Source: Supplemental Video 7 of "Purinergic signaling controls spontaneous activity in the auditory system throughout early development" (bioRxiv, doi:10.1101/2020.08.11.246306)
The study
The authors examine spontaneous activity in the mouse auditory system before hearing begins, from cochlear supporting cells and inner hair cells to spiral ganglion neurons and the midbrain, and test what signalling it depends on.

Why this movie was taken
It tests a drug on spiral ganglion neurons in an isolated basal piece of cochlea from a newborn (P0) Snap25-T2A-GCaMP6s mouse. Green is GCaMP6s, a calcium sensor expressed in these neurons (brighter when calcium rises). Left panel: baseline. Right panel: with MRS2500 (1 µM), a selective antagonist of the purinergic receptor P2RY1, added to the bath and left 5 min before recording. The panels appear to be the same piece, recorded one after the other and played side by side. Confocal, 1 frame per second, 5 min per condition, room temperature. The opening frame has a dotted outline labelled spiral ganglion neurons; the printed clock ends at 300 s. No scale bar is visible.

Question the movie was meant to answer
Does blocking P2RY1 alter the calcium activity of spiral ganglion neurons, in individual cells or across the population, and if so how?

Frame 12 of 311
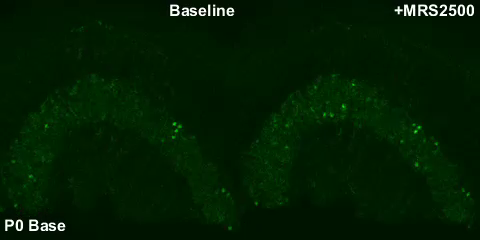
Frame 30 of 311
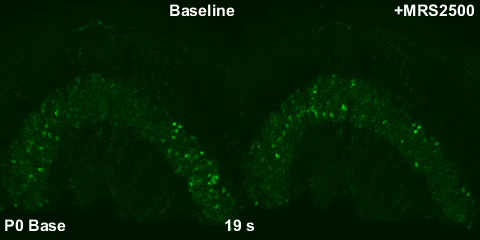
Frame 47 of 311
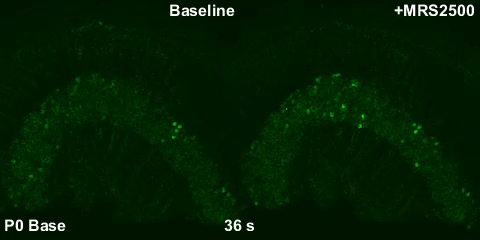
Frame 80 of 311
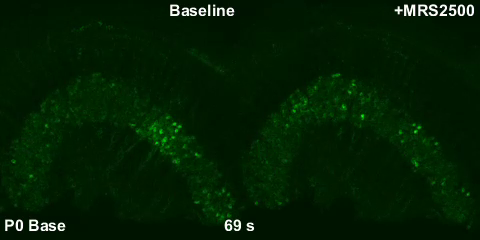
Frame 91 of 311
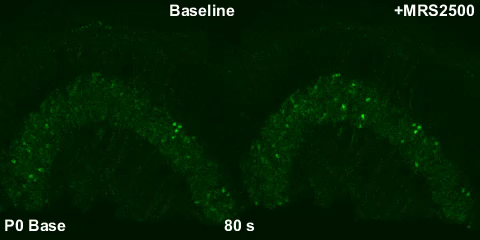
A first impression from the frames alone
P2RY1 block relocates activity: the bend, quiet at baseline, becomes the busiest region. Seen: none of the dense baseline bursts fills the bend, where only occasional lone somata flare. With MRS2500 bend neurons are raised or cycling in nearly every sampled frame, while the trio's limb loses its bursts. Uniform loss of drive would lower activity everywhere. Inference: P2RY1 signalling may hold the bend's hair cells or neurons quiet, for example by limiting potassium build-up, while driving bursts in the limbs. Alternatives are a focal-plane shift, slow drift, or a bend stretch without release sites that becomes excitable for another reason.

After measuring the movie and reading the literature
Bend brightens with drug; focus change not excluded
In one newborn mouse cochlea piece, blocking a purinergic receptor stopped bursts in the arms of the nerve-cell ganglion while its middle bend became brighter and slightly more active, but signs of a focus change there mean the movie cannot show that activity moved to the bend.

What this movie cannot settle comes first: there is one piece, with no focal stack, vehicle, washout or second neuron movie with the drug.

In the baseline recording, dense calcium bursts fill the limbs of the newborn spiral ganglion and mostly spare the core of its bend. With the P2RY1 blocker, the bursts vanish and scattered cells flare on their own. The loss in the right limb is firm: events fall in 77 of 90 squares. The bend becomes brighter at rest in 86 of 92 squares, by a median of 19 %, against 3 % in each limb. So the reader saw a real change in the pixels. 'Relocation' goes too far. Bend events rise only from 1.09 to 1.50 per square, not significantly at a stricter threshold. Of 14 bend cells identified in both recordings, 3 had more events, 7 the same and 4 fewer. The highest event rate under drug is at the left shoulder.

A local focus or tissue shift is my leading explanation for the bend, at about 50 %. Next to the bend, fibre signal drops by 34-51 % in 6 of 6 columns, whereas beside the right limb, which lost the largest bursts, it barely changes. Bend texture also sharpens, with no change in the limbs. Several measurements speak against this. Fibres left of the bend also dim without their cells brightening; across all 22 columns the relation is not significant; texture correlation is as low at the left end. A blur test that first seemed to explain the event gain failed its controls: it lowers the limbs too, leaves a gain when both recordings are blurred, and does not remove the resting rise. I therefore lowered the probability and treat the cause as undecided.

The chief rival is already described. The source paper reports lost coordination with no significant fall in transient frequency, and links this to uncorrelated hair-cell activity. The nearest paper opened, PMC7015667, attributes such activity to potassium accumulation after P2RY1 block. Neither, in the passages read, describes a bend effect. In Figure 8 a second piece has a bend already active at baseline and residual activity in bend and left limb, and Figure 7 shows bursts filling the bend in other pieces.

What is left as new is an uneven resting-level rise in one piece. That P2RY1 holds the bend quiet is untested here. Several pieces, a vehicle control, washout and a focal stack over the bend would decide it.

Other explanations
A. Uncorrelated activity after P2RY1 block through potassium build-up, standing out at the bend because that stretch had few bursts to lose (about 35 %, may coexist with a shift). For: described in PMC7015667 and invoked by the source paper for P0; 12 of 14 matched bend somata are brighter at rest. Against: matched bend somata show no gain in events (3 up, 7 same, 4 down); it does not predict fibre dimming next to the bend; it does not say why the bend is favoured. Potassium and membrane voltage are not measured here.
B. Slow drift, culture ageing or handling over about 10-15 min (about 10 %). No vehicle recording for this assay was found. In the CNQX/CPP movie resting level falls slightly (bend 42.8 -> 42.2), but that drug removes the activity itself, so it is not a vehicle control.
C. P2RY1 specifically holds the bend quiet (about 5-7 %). Untested here.
D. Display gain or sideways misregistration: rejected.

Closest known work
Nearest, opened: PMC7015667. Same: P2RY1 block abolishes coordinated events, raises uncorrelated hair-cell transients and tonic firing through potassium accumulation; NBQX abolishes neuron spiking. Differs: no map along the ganglion or bend effect in the passages read. Left as new: only the uneven position of the resting-level rise in one piece, confounded by possible focus change. PMC8871368 (opened): TMEM16A deletion disrupts supporting-cell waves; no regional gain in the passages read. PMC13237392 (opened): review; none in the passages read. PMC6262317: abstract only. PMC7842760, the published version of the source paper: not available in the open collection.

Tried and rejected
Blur matching as proof of a focus change: withdrawn, it failed its limb and both-recordings controls. Texture correlation as a bend-specific sign: weak, the left end is as low. Fibre-soma relation across the whole arc: not significant. Display gain and misregistration as causes. Build-up during the drug recording: bend events by thirds 0.61, 0.43, 0.46 per square, no rise. Two automatic masks failed for the main movie, replaced by a hand outline. Per-cell matching is limited: 56 of 140 baseline somata, 14 in the bend.

